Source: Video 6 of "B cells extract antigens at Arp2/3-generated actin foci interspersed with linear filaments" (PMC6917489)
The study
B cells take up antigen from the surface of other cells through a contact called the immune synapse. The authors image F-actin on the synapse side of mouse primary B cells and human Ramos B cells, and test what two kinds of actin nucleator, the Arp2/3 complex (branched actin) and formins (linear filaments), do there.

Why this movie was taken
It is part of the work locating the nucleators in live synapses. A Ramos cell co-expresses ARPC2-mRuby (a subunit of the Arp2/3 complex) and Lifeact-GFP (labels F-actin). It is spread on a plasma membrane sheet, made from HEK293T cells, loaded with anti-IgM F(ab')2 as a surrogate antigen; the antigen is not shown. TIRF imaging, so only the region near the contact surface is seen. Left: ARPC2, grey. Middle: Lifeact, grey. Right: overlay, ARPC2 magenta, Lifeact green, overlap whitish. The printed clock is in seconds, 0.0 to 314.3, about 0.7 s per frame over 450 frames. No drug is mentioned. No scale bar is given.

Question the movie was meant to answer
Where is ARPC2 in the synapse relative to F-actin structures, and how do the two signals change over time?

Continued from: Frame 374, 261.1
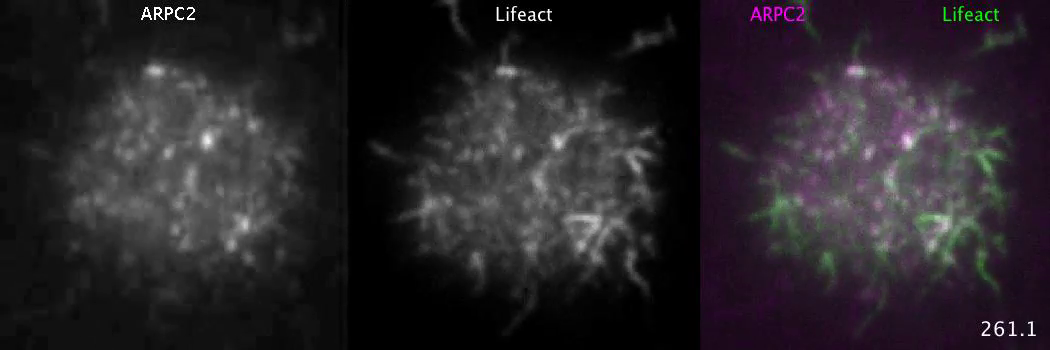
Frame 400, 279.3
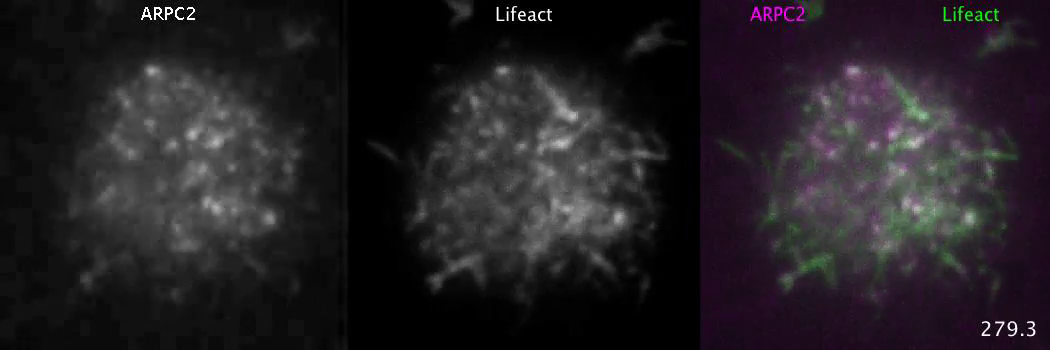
The synapse takes its long-lived inner Arp2/3 site through another burst and then into linear actin. ARPC2 there climbs from about 263 s and Lifeact follows about 2 s later; both stay high from about 269 to 272 s, consistent with the complex leading filament build-up. A satellite focus with both signals appears just toward the upper margin by about 267 s. From about 272 s the satellite elongates into a thick fibre pointing toward the margin, while its ARPC2 shrinks to a spot at the fibre's base. The main focus flattens into a bar and loses most of its ARPC2 by 279.3 s, so linear actin follows branched foci here. Formin elongation could explain the fibre, but bundling could as well. The earlier curved cable is already lost by about 267 s, while the core is strongest, so it was short-lived and did not drain the core.

The actin triangle breaks up within about 6 s and a diffuse mesh replaces it, gaining ARPC2 puncta from 273 s and a focus with both signals near the margin. At the lower margin, a short fibre carrying ARPC2 becomes a forked array with ARPC2 concentrated at its outer end, possibly branching on an existing bundle.

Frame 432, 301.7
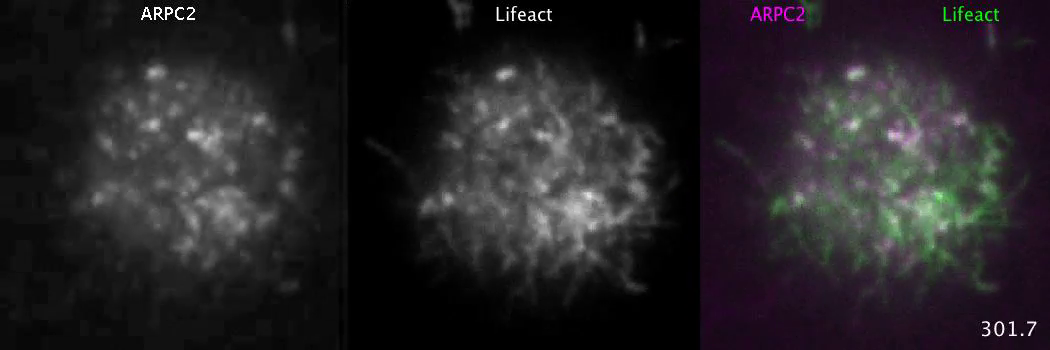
The synapse restarts branching where the long-lived inner site had flattened and surrounds its lower half with a fringe of ARPC2-poor fibres. The inner bar and thick fibre give way to a compact focus with both signals by 287 s. It extends into a short curved bar carrying ARPC2 by 290.5 s, then a hooked cable by 298.2 s. By 301.7 s the arc dims while ARPC2 stays strong in spots at its inner end, so the region can renew branching after each linear phase.

In the lower inner contact, actin condenses by 287 s and forms a thick wedge toward the margin by 294 s with relatively little ARPC2. ARPC2 then strengthens in the surrounding mesh as the actin becomes a bright patch by 301.7 s, consistent with new branching on existing filaments.

The forked array is lost by about 287 s; many short fibres later line that margin, perhaps formin-made. A looped side-margin cable carries ARPC2 patchily, while the upper marginal focus retains both signals and broadens, showing that some sites are much longer-lived than the fibres.

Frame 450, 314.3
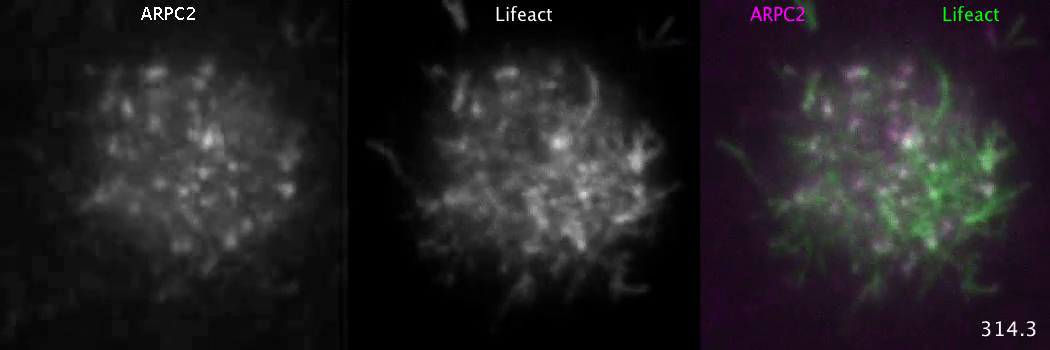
The synapse prunes its long-lived inner Arp2/3 site back to a compact focus while ARPC2-poor cables grow near its edges. The actin arc there shortens by about 306 s, reshapes repeatedly, and ends as a bright focus with strong ARPC2. The core therefore outlasts its arms and probably renews branching in place.

Near the upper side margin, a curved fibre, faint by about 304 s, sharpens by 308 s and lengthens through 312 s with little ARPC2. No ARPC2 focus marks its base: the nearest one lies well to the side and fades by about 304 s, when the fibre is already faintly there. Formin elongation, bundling or entry into the TIRF layer could explain it without a branched parent. The lower actin patch loosens into a mesh with small ARPC2 puncta, while the side-margin loops condense into a cluster carrying ARPC2 at spots.

Across the movie, ARPC2 marks mostly foci and patches, with fibres generally poorer in it. Some foci precede fibres, others coexist with them, and fibres can also gain ARPC2 or condense into foci. These signals allow branched sites to feed linear actin, but cannot show which nucleator made the fibres.

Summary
The B cell continually rebuilds the actin of a synapse that had already spread by 0.0 s. Its Lifeact footprint shrinks by roughly 15–20% over 314 s, mostly in the first 45 s and after about 220 s, while foci and fibres turn over within seconds to tens of seconds. ARPC2 gathers in foci and patches, probable sites of branching; a typical ARPC2 peak lasts about 10 s at half height. Fibres poorer in ARPC2 sometimes appear as a focus weakens (138–157 and 267–279 s), and sometimes while it still holds ARPC2 (21–24, 33–39, 128–132 and 160–177 s).

The reverse also occurs: fibre-rich regions become ARPC2-positive foci (by 42.7 s), and a central bar condenses into foci (201–221 s). Peripheral cables often stay ARPC2-poor while bundling or contracting, notably at 157–197 s. An inner site active from about 220 s peaks near 255 s and again near 270 s, flattens by 279 s, restarts by 287 s and ends as a compact focus.

In other B cells, actin protrusions are the main sites of antigen extraction (PMC6599028). In this study's uptake movie, ARPC2 and Lifeact gather twice at one antigen cluster, which then vanishes. With antigen not shown here, this movie cannot test that role.

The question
The movie answers the location question clearly and the timing question partly. Relative to Lifeact, ARPC2 is about 1.4 times more enriched at compact actin spots than along fibres, in nearly every frame sampled. In the study's companion movie the formin DIAPH1 shows no such preference. Exceptions include actin-poor ARPC2 patches (0.0, 60, 105.0 s) and bars carrying ARPC2 along their length (105.0 s).

Over time, the two signals mostly rise and fall together, with no average lag longer than one frame. At single sites ARPC2 can lead by 2–4 s (8–13, 104–110 and 263–269 s) or outlast actin (26–30, 79–88 s). The focus-then-fibre sequences were picked by eye: across about 200 ARPC2 peaks, fibre signal around them is on average no higher afterwards than before, although this coarse measure detects the 267–279 s case and misses the 138–157 s one. Branched foci may feed some linear actin, but the movie shows no general order. It cannot show formin activity or exclude bundling, capture or movement through the TIRF layer. In the study's drug movie, a Ramos cell given the Arp2/3 inhibitor CK666 keeps long fibres but shows few foci, so fibres need not all come from foci.

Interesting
1. *Persistent sites.* One upper marginal ARPC2 focus stays at nearly the same position for almost the whole movie while its brightness varies about threefold. More widely, averaged ARPC2 maps taken 84–154 s apart still correlate (r about 0.4–0.6, against under 0.2 when one map is shifted), so sites persist or recur. Local antigen, receptor clusters or adhesion may hold or re-recruit Arp2/3. I am confident of the persistence, not the cause. Test: image antigen and B cell receptor alongside ARPC2, and compare positions with randomised ones.

2. *Arp2/3 without matching actin.* ARPC2-rich, actin-poor patches recur centrally. They could hold inactive complex or filaments being disassembled, diffuse cytosolic ARPC2 could add haze there, or Lifeact could under-report some actin. Moderately sure. Test: add a WASP or cortactin reporter and a free mRuby control, check with a second actin probe, and inhibit Arp2/3 with CK666.

3. *No lasting central actin clearing.* Lifeact stays brighter in the centre than at the rim through 314.3 s, whereas A20 B cells on antibody-coated coverslips form a dense ring around an actin-depleted centre (PMC6591008), and on lipid bilayers an outer actin ring surrounds a central antigen cluster (PMC6599028). The membrane sheet may sustain central remodelling, perhaps because antigen there is less free to move. Fairly sure of the pattern here, but this is one cell. Test: compare many Ramos cells on sheets, bilayers and coverslips with matched antigen, over longer times.

